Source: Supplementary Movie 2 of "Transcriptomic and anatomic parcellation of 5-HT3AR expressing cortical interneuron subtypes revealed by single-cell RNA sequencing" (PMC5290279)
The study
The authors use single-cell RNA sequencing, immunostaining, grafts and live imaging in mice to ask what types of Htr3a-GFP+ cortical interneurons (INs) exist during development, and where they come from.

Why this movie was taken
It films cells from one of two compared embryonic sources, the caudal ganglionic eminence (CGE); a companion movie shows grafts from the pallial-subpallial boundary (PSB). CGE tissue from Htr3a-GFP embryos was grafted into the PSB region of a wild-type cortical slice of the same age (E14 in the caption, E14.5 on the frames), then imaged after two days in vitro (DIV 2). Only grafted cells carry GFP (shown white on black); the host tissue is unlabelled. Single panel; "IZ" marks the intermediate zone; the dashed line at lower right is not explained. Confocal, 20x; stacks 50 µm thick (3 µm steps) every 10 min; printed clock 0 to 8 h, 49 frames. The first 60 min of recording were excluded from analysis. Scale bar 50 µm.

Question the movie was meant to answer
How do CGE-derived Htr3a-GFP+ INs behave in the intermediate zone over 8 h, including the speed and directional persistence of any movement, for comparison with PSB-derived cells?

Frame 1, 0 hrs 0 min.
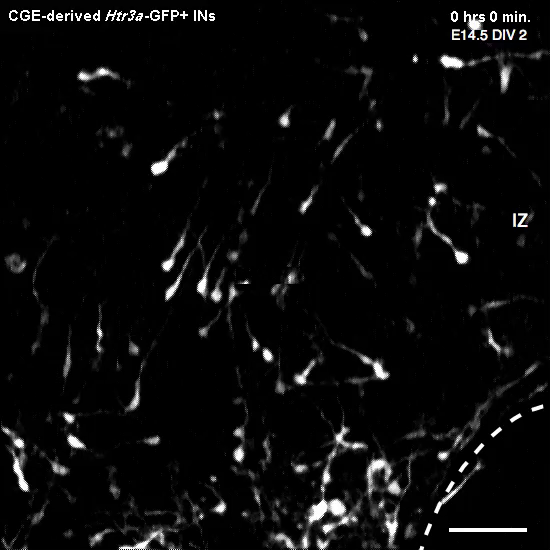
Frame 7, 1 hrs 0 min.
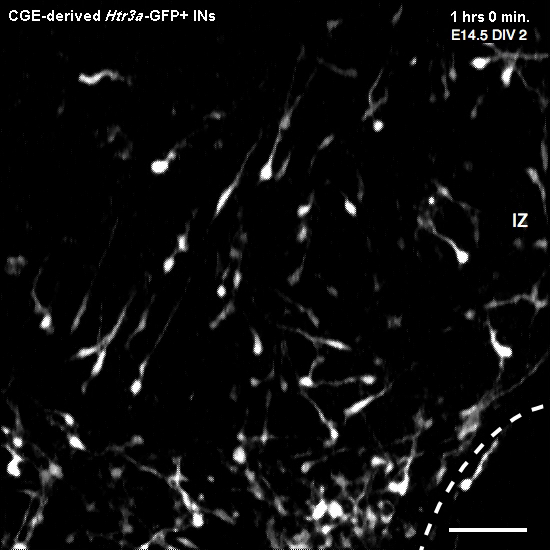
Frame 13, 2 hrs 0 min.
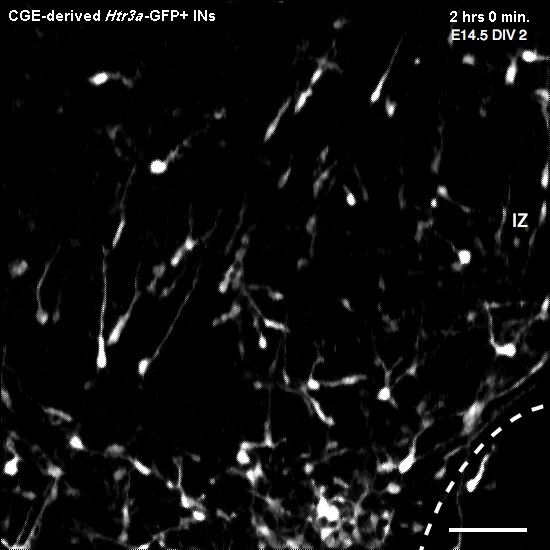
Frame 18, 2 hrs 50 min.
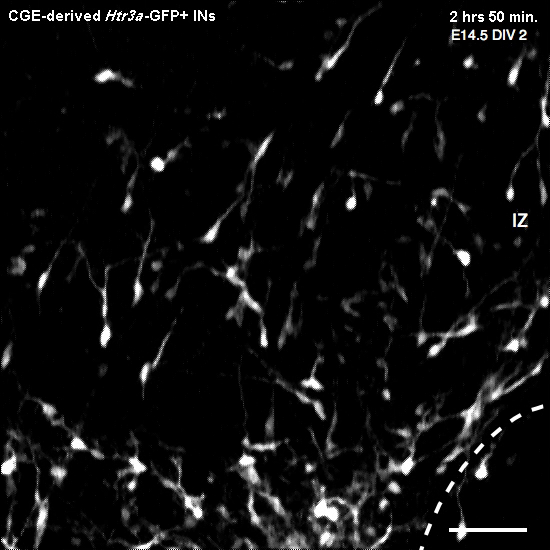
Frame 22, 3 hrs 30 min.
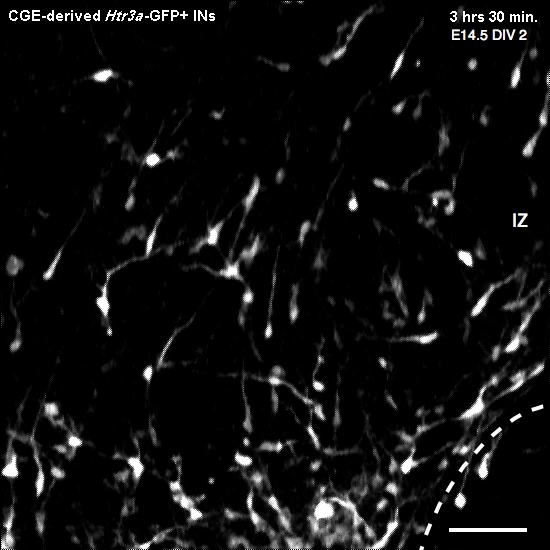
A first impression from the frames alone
One small site holds a parked soma for almost the whole movie while other neurons arrive beside it and also park. Seen: a compact soma is present here in essentially every sampled frame, shifting only about 20 µm in 8 h. A neighbour comes in along a straight process that ends at this soma (about 0 h 40 min to 2 h 40 min). From about 4 h 50 min a dimmer soma sits beside it with a parallel process, the two processes converging into a hairpin, and from about 5 h 20 min a third teardrop soma parks roughly 15-20 µm away. Inference: this is a local stopping place, either because the resident cell is attractive or adhesive, or because hidden tissue such as a vessel holds the cells. It qualifies the earlier note that local tissue is unlikely to set pauses. The resident could be a relay of similar-looking cells.

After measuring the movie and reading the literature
One parked neuron; neighbours split between passing and staying
One young neuron stays almost still for eight hours; of four clearly seen neurons that came close, two moved on and two stayed, and stopped cells are not more grouped there than chance predicts.

What could not be tested comes first: the movie is a flat projection of 50 µm with unlabelled host tissue, so depth, real contact, vessels and glia are unknown. Everything below concerns one site in one movie.

Migrating interneurons move in jumps separated by rests. The first reader saw one cell that rested all day while others arrived and parked. The resident is real. One soma is present in 49 of 49 frames and moves about 20 µm in 8 h. Its process ends in a knob that stays put from frame 8 to 49.

The arrivals are mixed. Of four clearly resolved neighbours, two left and two stayed. The neighbour arriving from the right, the first reader's main example, overlaps the resident in frames 17-20 and is on the other side by frame 22. The brighter cell stayed and the dimmer one travelled, both before and after the overlap; against this, the resident's outline shrank by about a fifth afterwards, so an exchange of places is not excluded. Either way one cell left. A visitor from below also left by frame 30. The teardrop soma stayed, but it was there from about 1 h 20 min rather than arriving at 5 h 20 min, with identity uncertain through overlaps. The dim partner stayed and crept in; its process tip meets the resident's knob in projection. Two further slow objects are ambiguous.

Is the place special? The count alone cannot say. Rests of 90 min or more occur in 66 of 230 tracks outside the graft. Parked neighbours near the resident are not in significant excess (25 µm: p = 0.24-0.73; 40 µm: 0.51-0.86), and parked cells are not clustered across the field (p = 0.53; the test finds planted clusters in 83% of runs). Against my reading, steps near the resident are slower than elsewhere (5.4 against 7.7 µm/h; 75th-90th percentile of sites), and the local test rests on only 7-14 tracks. A mild local effect remains possible.

I favour an individually paused neuron on a busy route (inference, about 65%) over a hidden anchor or slow spot (about 20%). The paper plots only average speed and persistence (Fig. 4f; text and supplements). Stationary interneurons beside moving ones are known (PMC3236753), as are mixed pass-or-pause responses at glia (PMC1950908) and cell-intrinsic pausing (PMC5847171). The resident is confirmed but ordinary; the stopping-place claim is not supported, though not ruled out.

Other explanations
1. Hidden vessel, glial strand or axon slows or anchors cells here (about 20%). For: slower steps (75th-90th percentile), fixed knob, second process tip meeting it, 2 of 4 stayed. Against: permutation p 0.24-0.86; 2 of 4 crossed. Untested: host tissue unlabelled.
2. Resident itself attracts or holds arrivals (about 7%). For: neighbour's process pointed at it and overlap lasted 4 frames; the dim cell crept in. Against: both arriving bright cells left; the neighbour's process already extended beyond the resident.
3. Resident is dead, dying or damaged (about 8%, could coexist with the main explanation). For: rounded, barely moves. Against: keeps a process for 8 h and gains a faint lower one late. No viability label.
4. Relay at frames 17-21 (about 10%, separate question of identity). For: saturated merge, resident area dropped by about a fifth afterwards. Against: brighter cell stayed and dimmer left on both sides of the merge; process and knob stay attached. In either case one cell left.
5. Pure projection overlap without contact: cannot be separated here.
6. Drift, repeated frames: rejected.

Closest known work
Nearest: PMC3236753 (opened in passages): 40.8% and 45% of GABAergic neurons in neonatal marginal zone in vivo are stationary (<5 µm in 1 h) beside moving ones. Same: parked and moving cells side by side. Differs: age, layer, 1 h criterion; no 8 h resident.
PMC1950908 (opened in passages): on meeting radial glial strands 54.7% of interneurons continue, 16.2% pause, 14.7% turn back. Same: mixed pass or pause at a contact. Differs: the partner there is glia.
PMC5847171 (opened in passages): pausing is cell-intrinsic (CCP1) and asynchronous. Same: pauses beside movers. Differs: MGE explants and slices.
PMC5998991 (Vegfa and interneuron proximity to vessels; seen in a check, not opened).
Left as new: only the particular case, an 8 h resident with a fixed process knob; no general claim.

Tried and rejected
My first version said neighbours 'mostly' pass; the count (2 of 4, plus ambiguous slow objects) does not support that and it is withdrawn. It also said brightness cannot identify the resident; the neighbour is in fact dimmer before and after. Drift and repeated frames rejected. Clustering at three thresholds and two radii: null; planted-cluster control 83% main, 48% PSB. Seed-following failed for the third cell from frame 29 and the dim cell after frame 27, and was captured by the resident for the departing visitor; segmentation and by-eye sheets were used instead. The left-hand traveller after frame 28 is ambiguous because it meets a vertical cell.

